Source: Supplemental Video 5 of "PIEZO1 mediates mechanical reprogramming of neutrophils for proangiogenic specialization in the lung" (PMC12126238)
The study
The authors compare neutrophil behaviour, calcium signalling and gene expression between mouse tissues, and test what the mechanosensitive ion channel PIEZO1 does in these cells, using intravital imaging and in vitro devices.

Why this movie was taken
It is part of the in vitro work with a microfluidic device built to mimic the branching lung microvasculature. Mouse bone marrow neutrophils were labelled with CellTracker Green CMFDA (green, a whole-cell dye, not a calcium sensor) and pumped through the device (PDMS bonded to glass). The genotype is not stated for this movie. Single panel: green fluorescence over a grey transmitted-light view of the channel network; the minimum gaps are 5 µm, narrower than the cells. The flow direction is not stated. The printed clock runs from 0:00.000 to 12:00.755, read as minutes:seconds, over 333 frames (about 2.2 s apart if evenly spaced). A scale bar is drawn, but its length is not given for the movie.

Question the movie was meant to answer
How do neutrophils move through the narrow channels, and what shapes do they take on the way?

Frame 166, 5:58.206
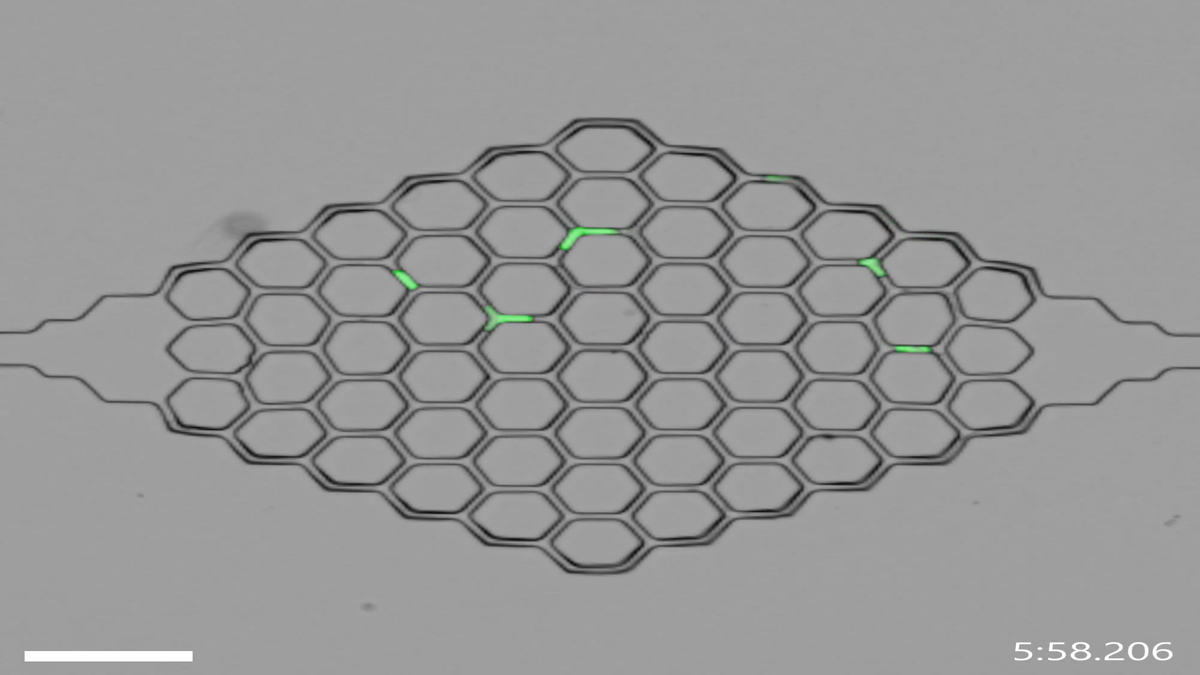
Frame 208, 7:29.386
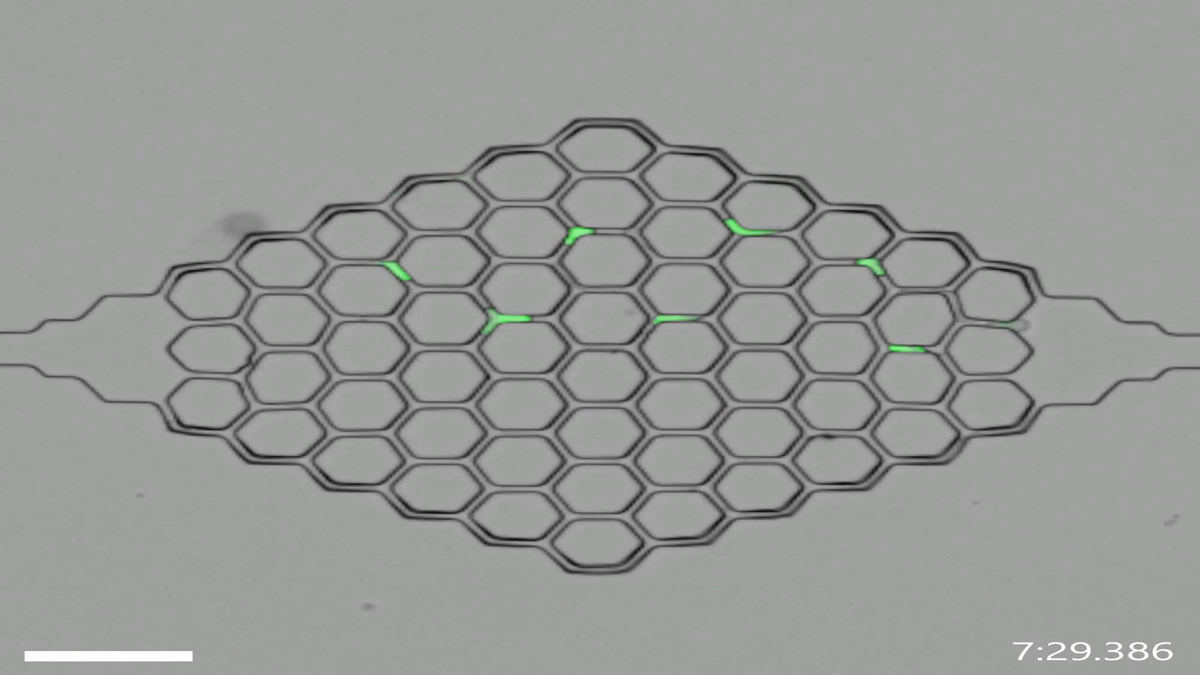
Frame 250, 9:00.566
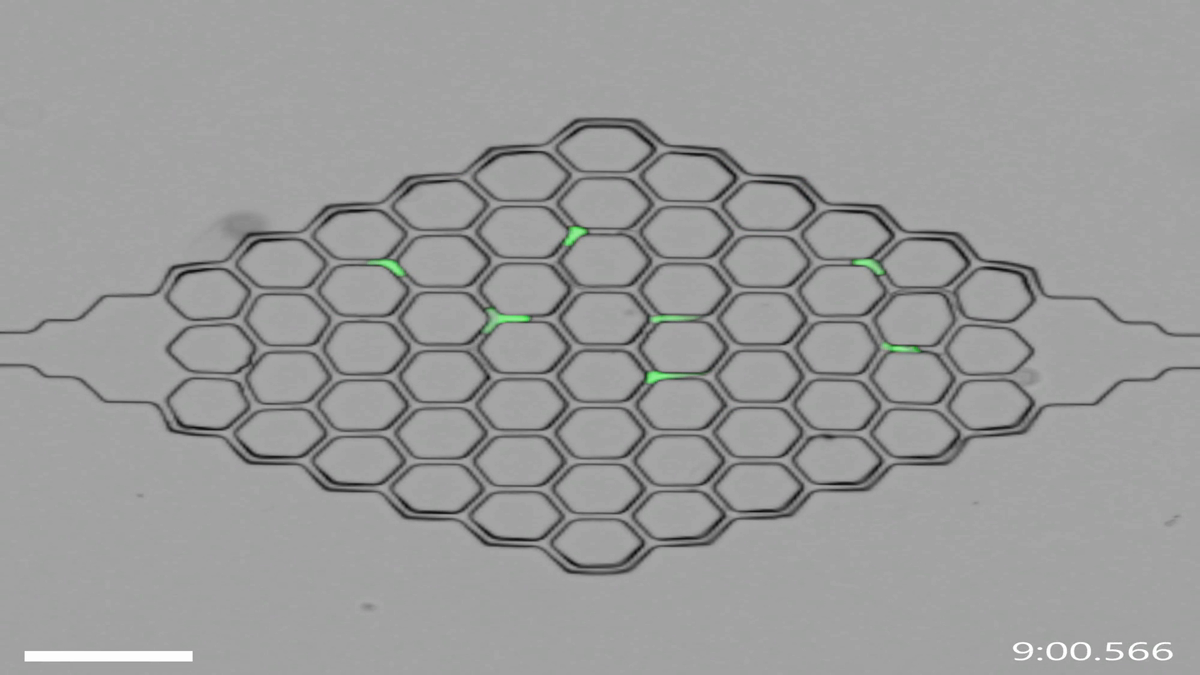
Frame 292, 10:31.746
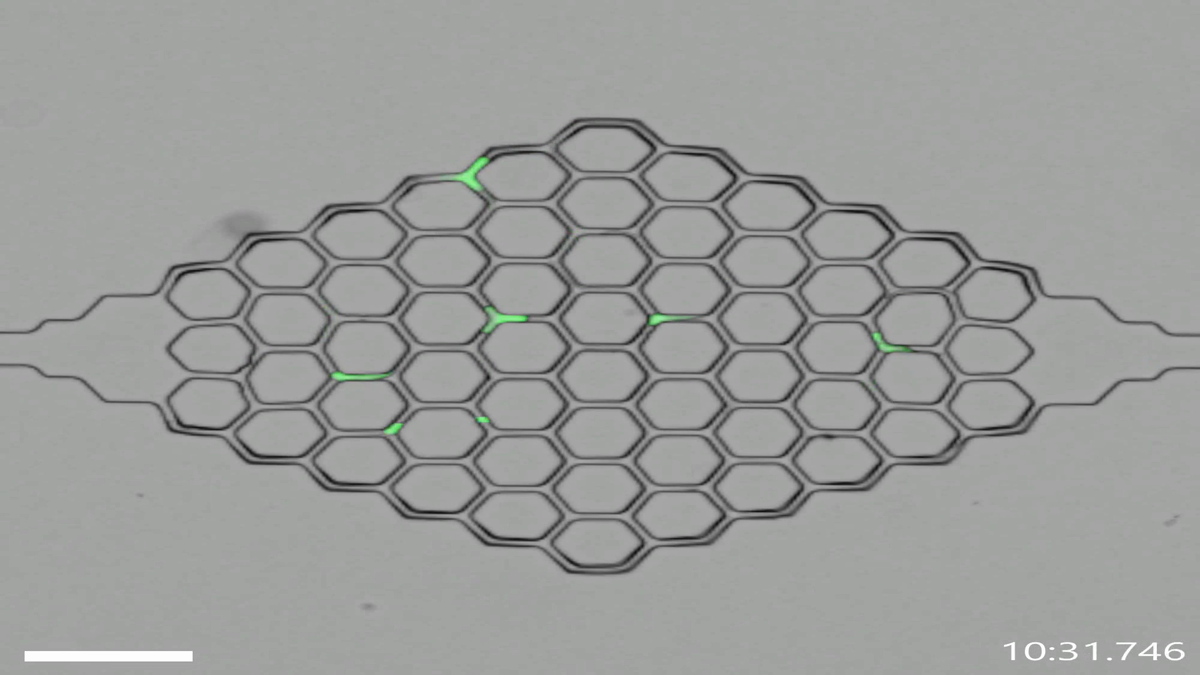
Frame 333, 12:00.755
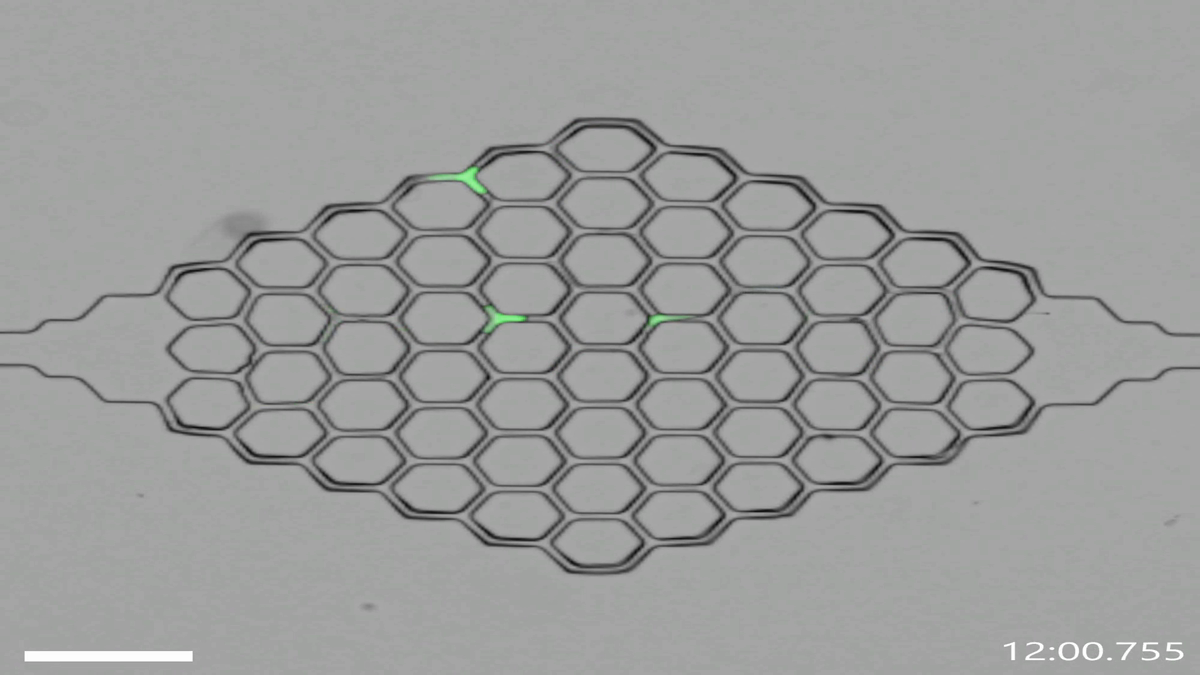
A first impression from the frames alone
One lodged neutrophil extends and withdraws its front repeatedly, about every two minutes. The front reaches the junction and leans in by about 7:29, slips back by about 8:08, curls into the lower branch by about 9:35, returns to a wedge by about 10:16, extends again from 10:53 and draws back after 11:37. Extensions about 7:30, 9:35 and 11:20 are roughly 105-125 s apart, so the separately noted reversals may be one slow cycle that returns to the same branch. It could be an actomyosin-driven probing cycle, or passive rocking by pressure changes as neighbours plug and clear. The clearance below explains at most one withdrawal. Three cycles in one cell are too few to establish a rhythm.

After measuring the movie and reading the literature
Stuck neutrophil jerks forward, creeps back, without rhythm
One neutrophil stuck in a narrow channel jumped forward at six irregular moments and clearly slid back twice, but this is not a two-minute rhythm, and the movie cannot tell whether the cell itself or local pressure drives it.

The question was whether a neutrophil stuck in one channel segment extends and withdraws its front about every two minutes, and whether that is an active probing cycle.

No test of cause was possible: the movie has a whole-cell dye, no pressure record, and a frame every 2.17 s. The one causal test available, coincidence with neighbours, came out at chance.

What is seen, in one cell: it arrives at frame 185, lodges at a junction and stays to the end. The mesh is stable to 0.3 pixel. Its front creeps back almost 2 µm between frames 208 and 231 and about 3 µm between 266 and 291, far above the front noise of about 0.1 µm. The third withdrawal is only one or two pixels. Two of three claimed withdrawals are therefore secure. Forward moves are abrupt and there are six, at 15 to 82 s intervals, on a net advance into the lower branch. Autocorrelation at 95-135 s is no stronger than autocorrelated noise (p = 0.10). The two-minute rhythm is not supported.

In both secure withdrawals the rear moves back too, which by the reader's own criterion favours pressure over front shape change. Four of six steps follow or coincide with a visible event, such as a cell lodging at 206 or a collision at 262, and one neighbour withdrew at the same time as the target.

Much speaks against a simple pressure account. Four of six is near the three expected by chance (p = 0.32), 38 of 43 event frames have no step, the step at 254 precedes its nearest passing cell, and that at 240 has none. Other lodged cells showed no large step at these moments, 0 of 29 tests, which argues against the pump or mesh-wide pressure. Several crept downstream while the target retreated. Any pressure change must be local. Another lodged cell (43) drew in its front with its rear fixed, so front-only change exists in this device. At least 3 of 15 other long-tracked lodged cells moved back.

I put local pressure at about 45% and irregular active motion at about 40%: close to undecided.

The paper reports only deformation and retention; Fig. 5 and all supplemental legends show no such tracks. The nearest paper opened, PMC5470826, has neutrophils retracting or forming pseudopods under deformation in 5 µm gaps. What remains new is one irregular path, so interest is low. A pressure log, tracer beads and a myosin inhibitor would decide.

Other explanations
1. Irregular active protrusion and contraction, alone or on top of pressure (about 40%). For: no proven trigger, steps not shared by other lodged cells, withdrawal against the flow, front-only withdrawal in cell 43. Against: abrupt steps, rear moves too in the target; no cytoskeletal readout.
2. A regular two-minute actomyosin clock (about 3%). Against: intervals 15-82 s, ACF p = 0.10, third withdrawal 1-2 px.
3. Pump stepping or supply pulsation (about 5%). For: an infusion pump was used. Against: 0 of 29 co-steps in other lodged cells.
4. Imaging artefact (about 2%). Drift at most 0.3 px; moves far above noise. The cell dims at f255-256, unexplained.
Remainder: unresolved.

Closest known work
Nearest opened: PMC5470826 (passages). Same 5 µm gaps; deformation makes primed neutrophils retract pseudopods, and moving resting cells back and forth at 1-5 mbar induces them. Differs: serial channels, transit times and rounding; no stepwise advance and back-creep of a lodged cell in the passages read.
PMC7220926 (passages opened): neutrophils raise hydraulic resistance in bifurcating channels and bias followers. Differs: chemotaxing cells; no back-sliding of lodged cells in those passages.
Not opened, abstracts only: PMC5747476 (red cell occlusion and network pressure feedback), PMC10150694 (competing fronts in HL60 cells), PMC7725310 (pseudopod starts are random).
What is left as new: only the measured irregular step-and-creep path of one perfused, lodged neutrophil. Ten searches at most were allowed, so absence in print is not established.

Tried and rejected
Two-minute period: not supported (p = 0.10). Rear fixed while the front moves: not so in the 2 secure withdrawals. Steps locked to neighbour events: not significant in any version (p = 0.26, 0.32, 0.64; mean-velocity contrast p = 0.23 and 0.11). Pump or mesh-wide pressure: 0 of 29 co-steps. Mesh-wide fall during withdrawals: other cells advanced. Drift and duplicated frames: excluded. Not runnable: pressure log, beads, inhibitors, calcium. My first crop missed the target, corrected in a check. My earlier draft gave pressure 60%; lowered after a check and the cell 43 result.

